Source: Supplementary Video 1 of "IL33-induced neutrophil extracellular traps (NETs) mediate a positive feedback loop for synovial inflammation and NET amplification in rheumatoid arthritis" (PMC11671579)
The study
The authors study neutrophil extracellular traps (NETs, DNA-based structures that neutrophils can release) in the joints of people with rheumatoid arthritis. They use patient synovial fluid and tissue, isolated human neutrophils, cultured fibroblast-like synovial cells and an arthritis mouse model, and ask how the cytokine IL-33 relates to NETs.

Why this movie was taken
It is the IL-33 condition of a live-imaging set; companion videos show PBS and PMA. Neutrophils isolated from peripheral blood (from rheumatoid arthritis patients, according to the text citing the videos) were cultured in a 24-well plate with IL-33, 100 ng/mL according to the matching figure legend. Grey is the transmitted-light image. Green is Sytox green, a DNA dye added to the medium, used by the authors to label dying cells (NETs). Single panel, Leica DMi8 microscope, one image every 2 min; the printed clock runs from 00:00:00 to about 01:58:00. Scale bar 100 µm. The exact time of IL-33 addition relative to the first frame is not stated.

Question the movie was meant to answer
How do the neutrophils and their Sytox green signal behave over time in the presence of IL-33?

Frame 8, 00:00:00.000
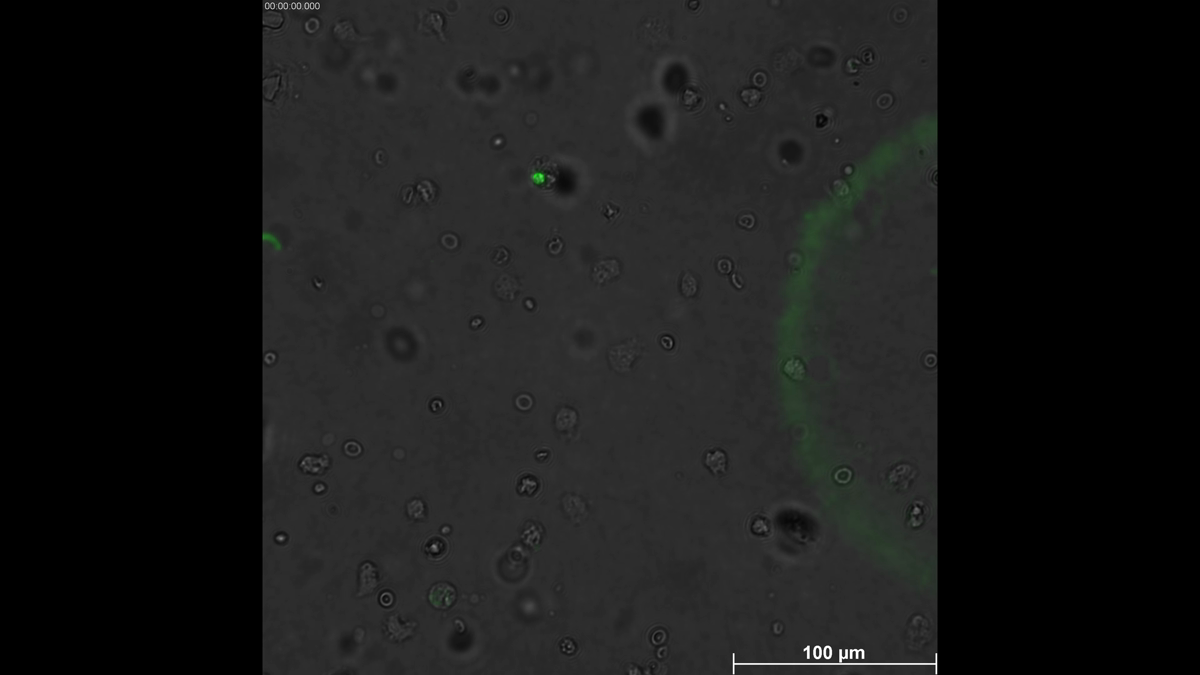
These are blood neutrophils, short-lived phagocytes with a lobed nucleus and granules full of proteases and myeloperoxidase. Normally they adhere, crawl and engulf microbes. From other work, under strong stimulation they can also decondense their chromatin, often with help from oxidants or the histone-modifying enzyme PAD4, and expel it as NETs. IL-33, an alarmin released by damaged tissue, signals through the receptor ST2. The experiment asks whether it pushes patient neutrophils toward this fate. Sytox green cannot cross an intact membrane, so its signal reports DNA that has become accessible, through membrane rupture or release; alone it does not separate NETs from other lytic death.

At the first frame most neutrophils still exclude the dye. Many granular cells, roughly 12–16 µm across, are flattened or irregular in outline, which suggests adhesion and perhaps crawling, while others remain round. The smaller smooth rings and discs are probably leftover red cells, which have no nucleus to stain. One neutrophil-sized cell carries a compact, bright Sytox spot, so some DNA was already exposed, and a rounded cell lower down shows faint, patchy signal, possibly early leakiness. No spread DNA cloud is evident. The broad glowing arc is far larger than any cell and probably out-of-focus fluorescence, so I would not count it as a NET.

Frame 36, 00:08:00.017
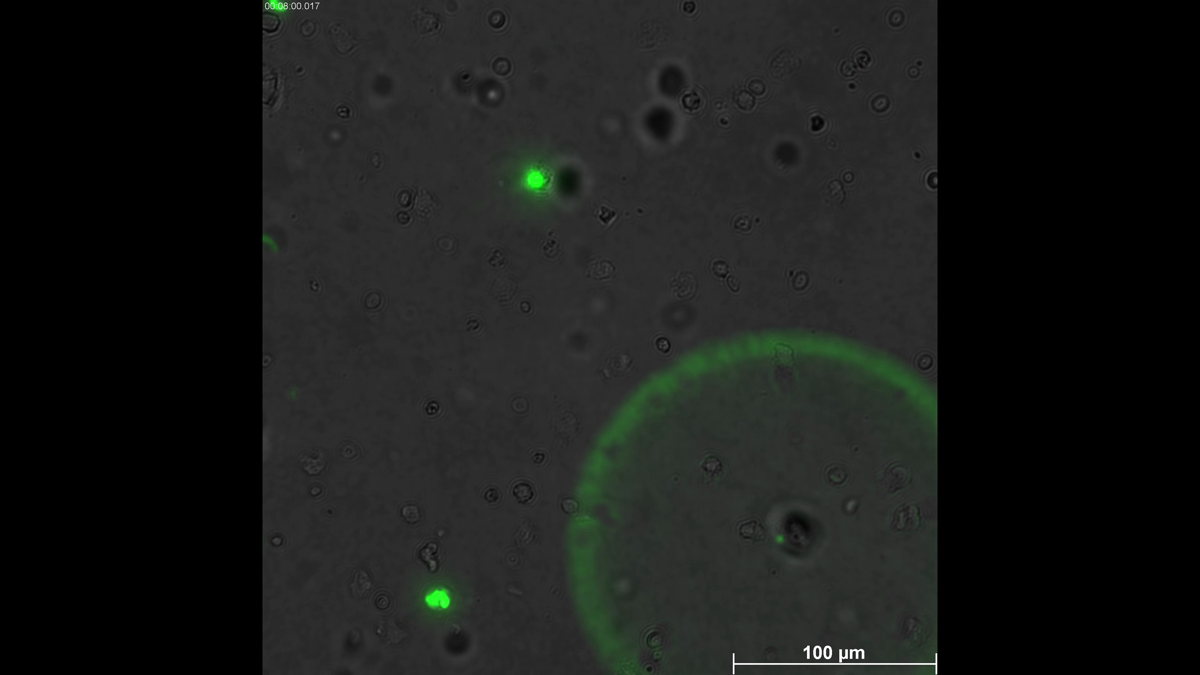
The membrane of the rounded neutrophil near the lower left has now failed, confirming the early leakiness suspected at the start. Its Sytox signal rises from faint patches to bright lobes within about 4 minutes and changes little in shape after that. The dye has probably entered through the damaged membrane and bound DNA still packed in a lobed nucleus. In classical NETosis, known from other work, the lobes are lost as chromatin decondenses before the membrane ruptures, so this looks more like lytic permeabilization, at least so far. The first positive cell also brightens while its DNA stays compact; the soft halo is probably glare, not released DNA.

Most neighbours still exclude Sytox. Several change outline, flattening or contracting, as living, motile neutrophils do. The large arcs appear and vanish between frames, which supports their being out-of-focus material drifting overhead. Because both deaths had begun by the first frame, they cannot be credited to IL-33.

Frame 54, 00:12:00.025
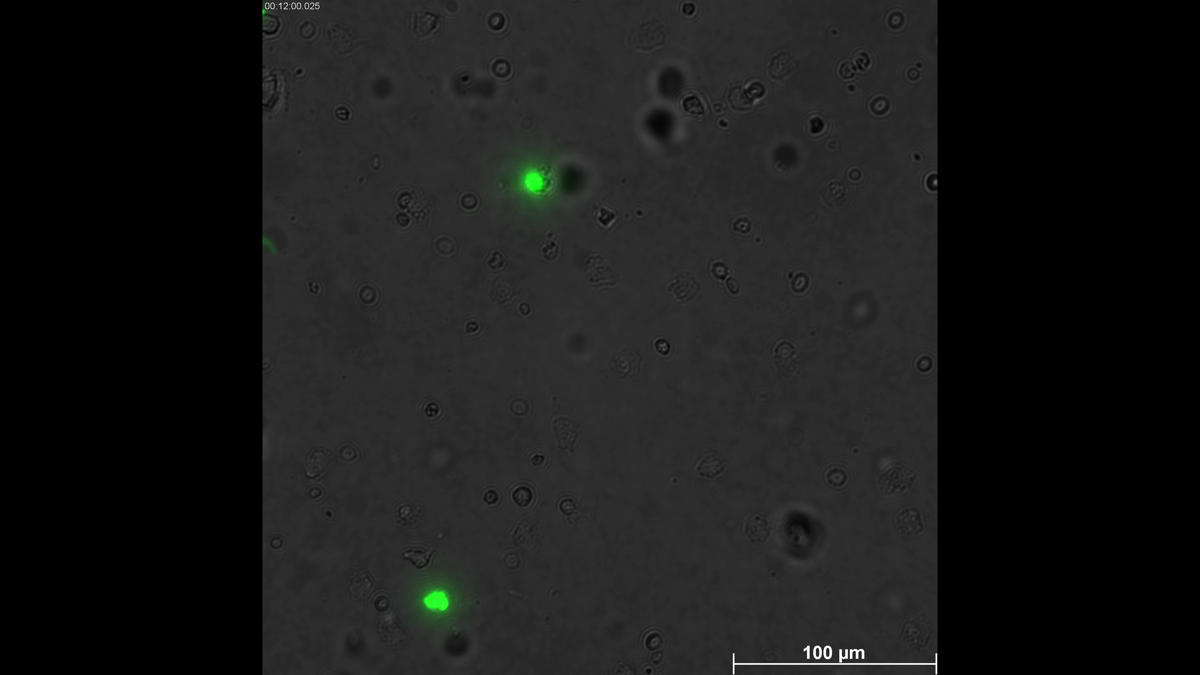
The living neutrophils are spreading and changing shape, and no new cell loses membrane integrity in these 4 minutes. Near the dark out-of-focus body, two compact neutrophils flatten into thinner, wider, granular cells, mostly within the first 2 minutes. Another, above them, broadens and then draws up into a rounder body with a faint flat skirt. Such fast reversals probably reflect actin polymerization pushing the edge out, integrins gripping the plastic and myosin pulling it back. All of this needs energy and an intact membrane, consistent with these cells still excluding Sytox. IL-33 could be priming them, but in the PBS companion movie granular neutrophils also lie flat and reshape over the same minutes, so spreading alone is no sign of an IL-33 effect.

In the two dead cells, DNA stays confined to roughly nuclear size. The lobes of the lower one look a little less distinct, which could mean slight chromatin loosening or just a saturating signal. No DNA has visibly spread outward.

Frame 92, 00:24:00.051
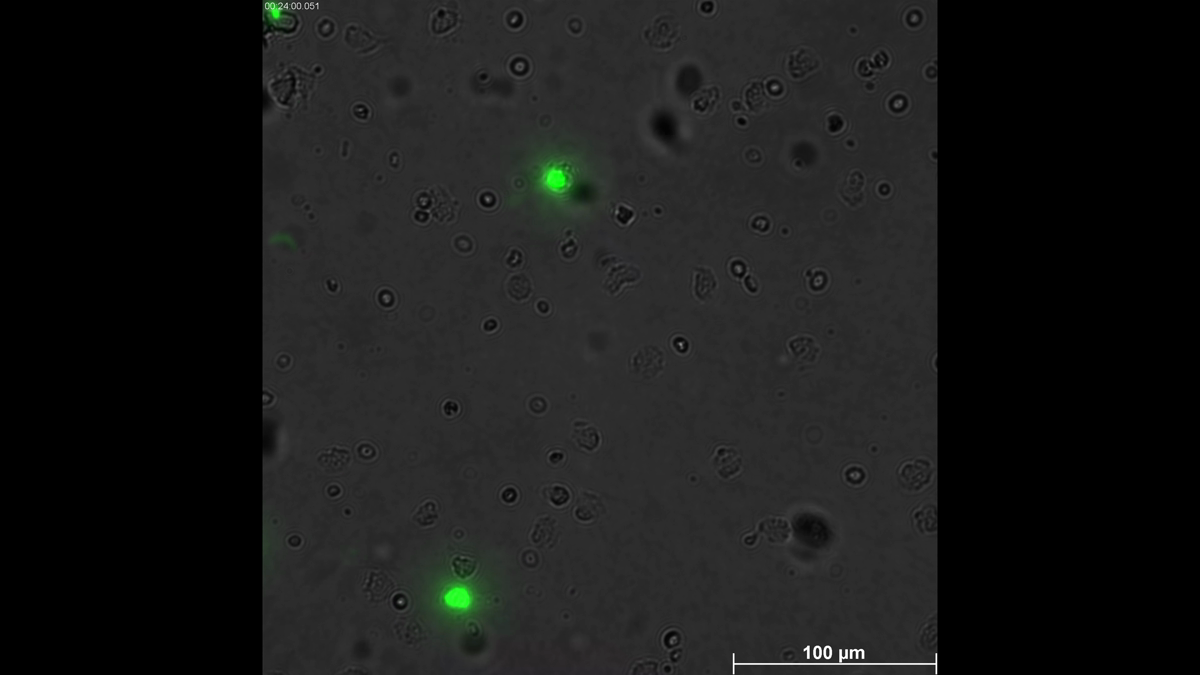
The surviving neutrophils keep crawling and reshaping, and no additional cell visibly loses membrane integrity during these 12 minutes. One neutrophil above the lower dead cell changes from ragged to rounded, elongates, then turns and crawls until it nearly touches the corpse. Relative to its neighbours it covers roughly 15 µm, an ordinary crawling distance driven by actin at the front and myosin at the rear. It could be following attractants leaking from the dead cell, but one track cannot exclude random wandering. Near the lower centre, a smooth round cell becomes irregular and moves toward a neighbour that has spread flat. These cells still exclude Sytox, so any IL-33 priming has not yet caused detectable lysis.

In the lower dead cell, the DNA outline has become rounder and widens slightly, but its signal is saturated. Slow chromatin loosening is possible, though glare from accumulating dye would look the same. The bright material at the upper-left edge was already partly visible and drifts into view, so it is not a new death.

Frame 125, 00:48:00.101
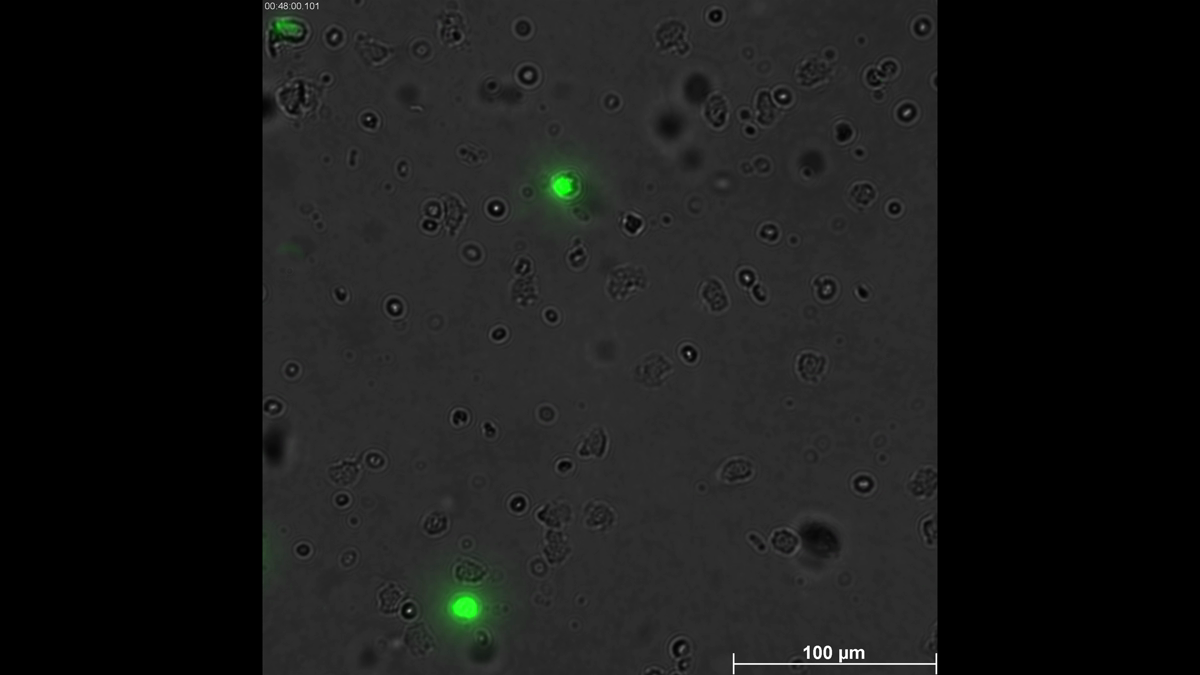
The surviving neutrophils stay attached and active, and none of the cells that can be followed in place becomes Sytox-positive between 00:24 and 00:48, although nothing was shown between 00:28 and 00:42. Near the lower centre, a compact, refractile neutrophil flattens within about 2 minutes, then keeps reshaping and makes contact with the spread neighbour below it. That contact could be chemotactic clustering, or chance meeting of two crawling cells. Higher in the field, a crescent-shaped neutrophil broadens almost in place, consistent with integrin-based adhesion and actin-driven spreading. The neutrophil beside the lower corpse flattens and changes outline but does not visibly engulf it, which weakens the idea of sustained attraction.

Both corpses keep their DNA at roughly nuclear size, the upper one inside a visible rounded cell outline, so neither has formed a spread NET. Two further bright bodies each appear in only one frame, so they are probably floating dead cells or debris, not local deaths. The absence of new lysis does not yet exclude NETosis: in PMA-treated human neutrophils, chromatin began to expand after about an hour and NETs were released at about two hours (PMC6138659).

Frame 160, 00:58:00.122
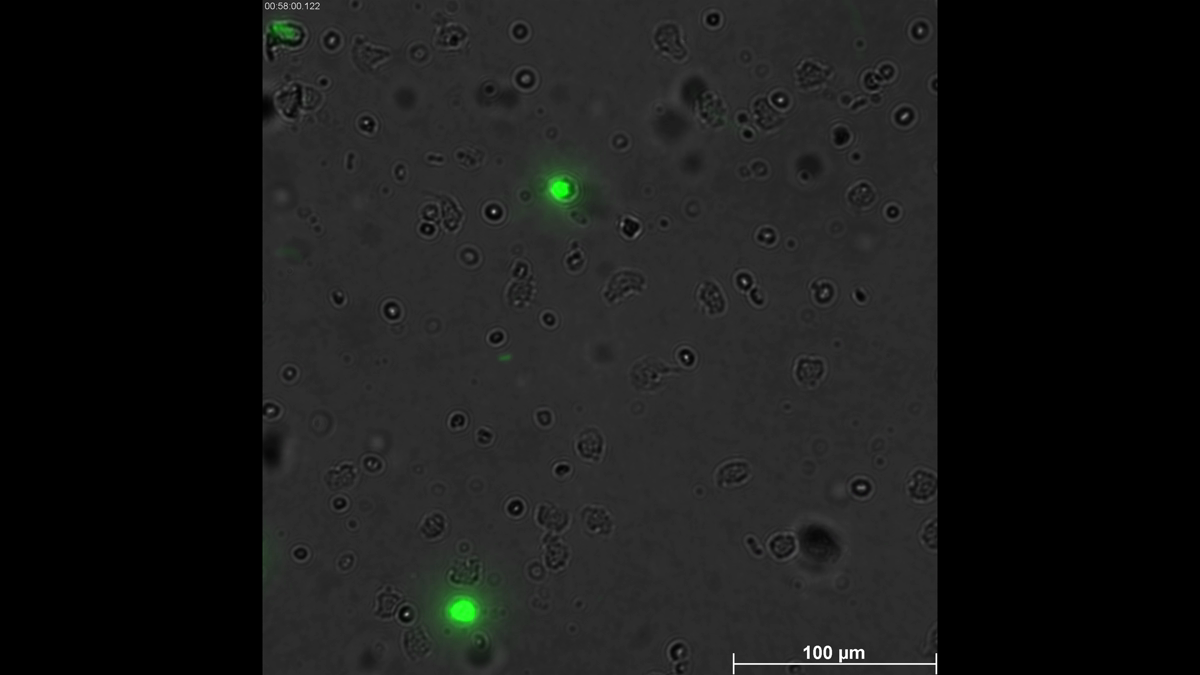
The surviving neutrophils keep remodelling their cytoskeleton, and none shows clear membrane failure in these 10 minutes, but one begins to lose its spreading. At the upper left, a neutrophil that lay thin and ragged against a piece of solid debris draws up into a smooth dome, while its DNA still all but excludes Sytox. Elsewhere in the literature, cells retract and round up as NETosis proceeds (PMC6138659), but other dying neutrophils may round up too. Near the centre, a broad, flat neutrophil bends further into a crescent, as expected if actin pushes a curved front while the rest lags. The spread neutrophil below it sends out a thin process that almost reaches a small neighbouring cell. This could be probing, or a retraction fibre left as the body draws back. Neither carries Sytox signal, so neither is an extruded NET.

Both corpses still hold their DNA compactly. A small Sytox-positive sliver travels steadily down the left-central field, roughly 150 µm in 8 minutes, turning as it goes. It is probably a DNA-bearing fragment carried by the medium, not material released by a cell here. The neutrophil next to the upper dark out-of-focus body shows faint specks in the latest frame; they trail beyond its outline, so passing debris is likelier than leakage.

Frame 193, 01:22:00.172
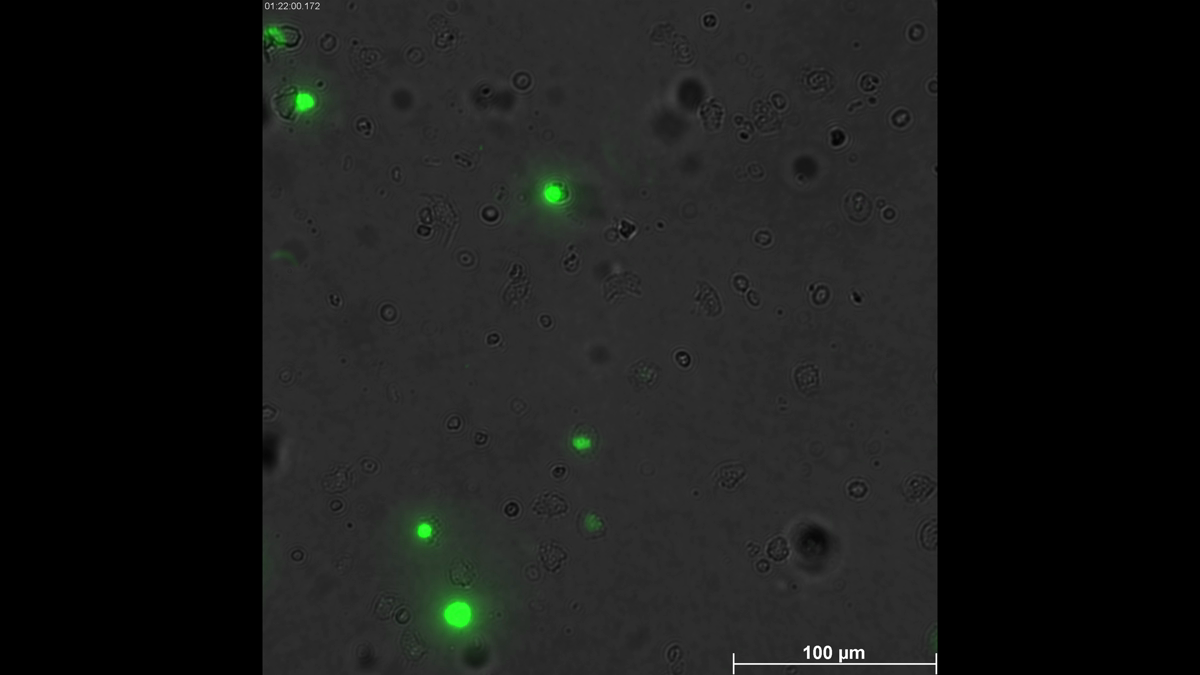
A wave of membrane failure has begun: four neutrophils that still excluded Sytox at 00:58 now admit it. The smooth, domed cell against the upper-left debris is already positive at 01:12, when the record resumes after 14 minutes without images, and keeps brightening. Two lower-central cells fill gradually, the upper from barely detectable signal at 01:12–01:14 and its neighbour from about 01:16. A rounded granular cell above and to the left of the lower corpse lights up within 2 minutes, by 01:20, with a single round mass of DNA about 6.5 µm wide and no lobes.

These tempos suggest different routes. Abrupt labelling of a compact, unlobed nucleus fits sudden rupture, perhaps late apoptosis or necrosis, although loss of lobes before rupture is also expected in NETosis. The slower pair have rounded, smoother outlines and patchier internal DNA signal, which could be early NETosis with loosening chromatin or simply slow leakage. No DNA visibly spreads beyond any cell. The delay would suit an IL-33 response, but ageing in culture or light damage could also cause it.

Many neighbours remain negative, including one flattened cell trailing probable retraction fibres and the neutrophil directly above the lower corpse. The neutrophil beside the upper dark body also shows no signal now, supporting passing debris as the source of its earlier specks. The central spread cell has new faint specks, still uncertain.

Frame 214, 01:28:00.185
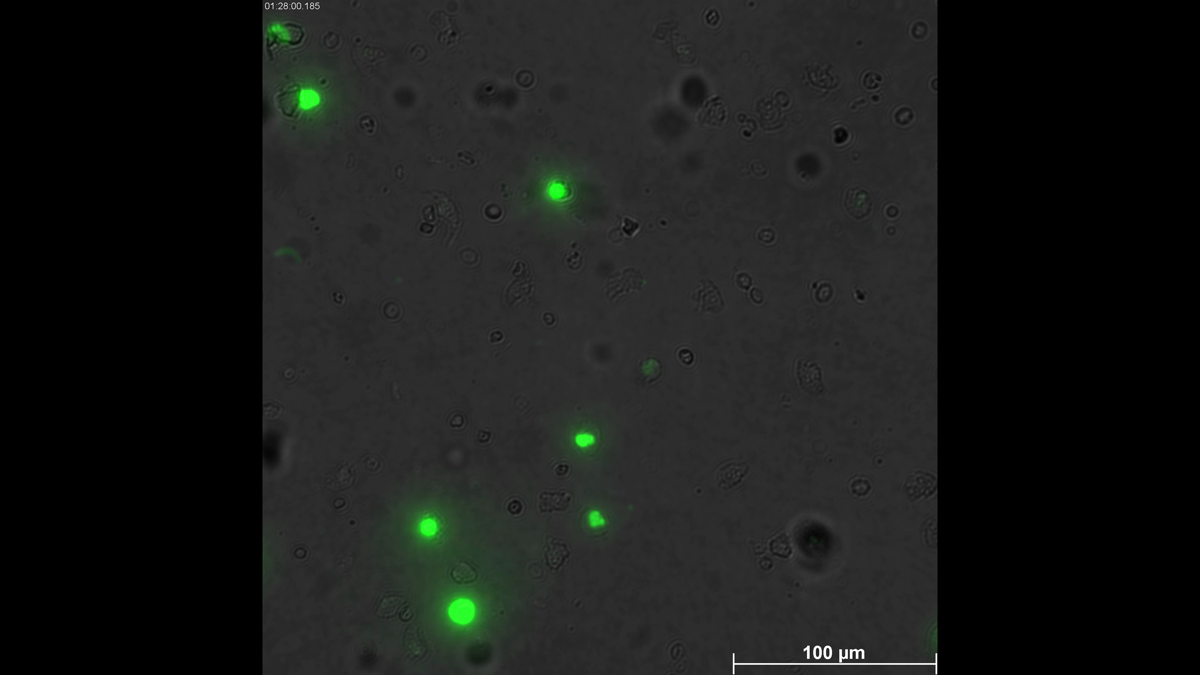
The slow form of membrane failure is spreading: the central neutrophil, spread and faintly speckled at 01:22, has drawn in to a smaller, smooth, round outline and now shows patchy Sytox signal. Its specks were therefore probably real early leakage. Rounding suggests that its actin cortex and adhesions are giving way as the membrane becomes permeable.

The lower-central pair, ahead on the same route, brighten steadily over these 6 minutes. The lower cell now shows about three distinct lobes, the upper a compact, two-part body. A swelling nucleus can keep its lobed shape at first (PMC6138659), so lobes alone do not exclude NETosis. But while the signal is still unsaturated, each nucleus brightens several-fold at an almost constant width of about 7–8 µm. This weakens my earlier suggestion of early NETosis and favours gradual dye entry into an intact, segmented nucleus. The abruptly labelled round cell differs: its single DNA mass widens from about 7.6 to 10 µm, which could be swelling chromatin, though saturation and glare probably add to it.

Living neighbours keep reshaping and excluding dye, so failure is cell by cell, and no DNA spreads beyond any cell. A flattened neutrophil in the upper right has faint specks, not yet clear leakage.

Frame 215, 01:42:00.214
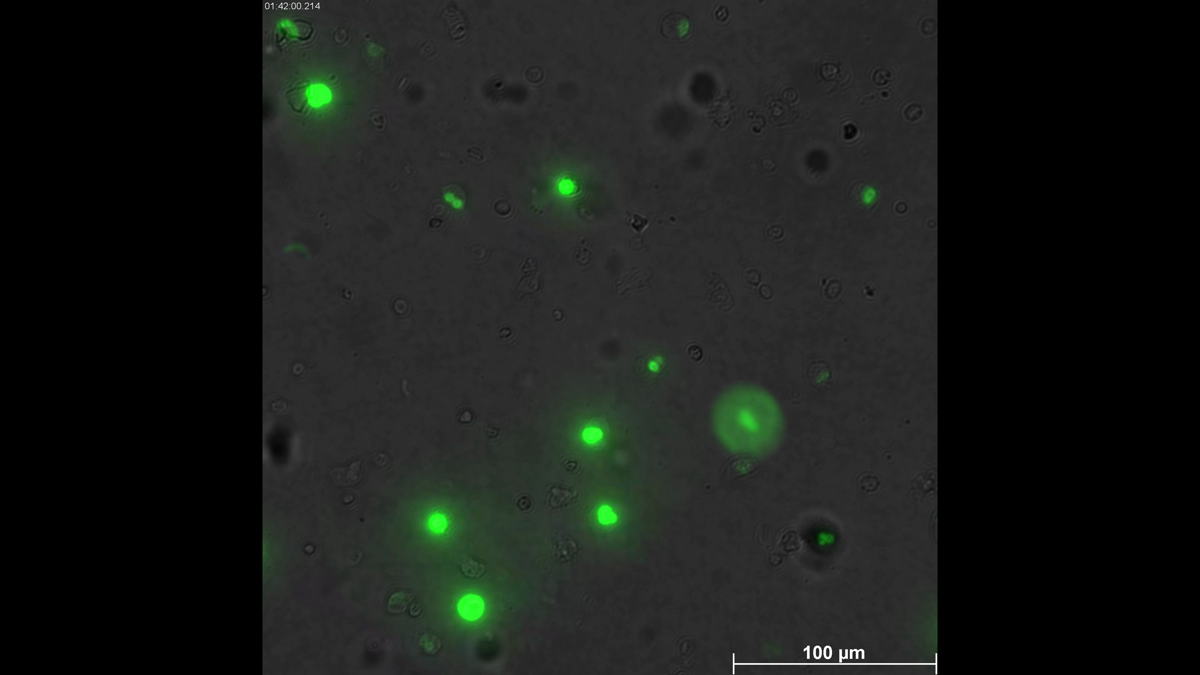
Membrane failure has spread through the population by the time images resume at 01:42, so the order of events over the preceding 14 minutes is unrecorded. The upper-right neutrophil with uncertain specks at 01:28 has clearly become permeable, and the upper-left cell that was spread with trailing fibres has rounded up and shows two Sytox-positive lobes. A cell at the top edge is also round and positive, and a compact lobed nucleus now labels within the lower-right dark body, where a cell had probably been hidden. Several others, including formerly flat cells to the right of centre, show weaker patchy signal, probably early leakage. Loss of spreading again accompanies permeabilization, as expected if adhesion and the actin cortex fail together.

In the central neutrophil, diffuse speckling has resolved into two unequal bright lobes, supporting dye entry into a segmented nucleus. The lower-central pair now have smoother, broader DNA masses, about 10–11 µm, with a notch still marking the lobes of the lower one. The debris-bound cell's DNA has widened to about 13 µm. Chromatin loosening is possible again, though all three signals are saturated and glare would broaden them too. No web of DNA is visible.

The large disc is probably a floating, out-of-focus dead cell. Some neighbours still exclude dye. At the same clock time the PBS companion field has only about three bright cells, against about eleven here, so ageing and imaging alone probably do not explain the wave, if the two fields were handled alike.

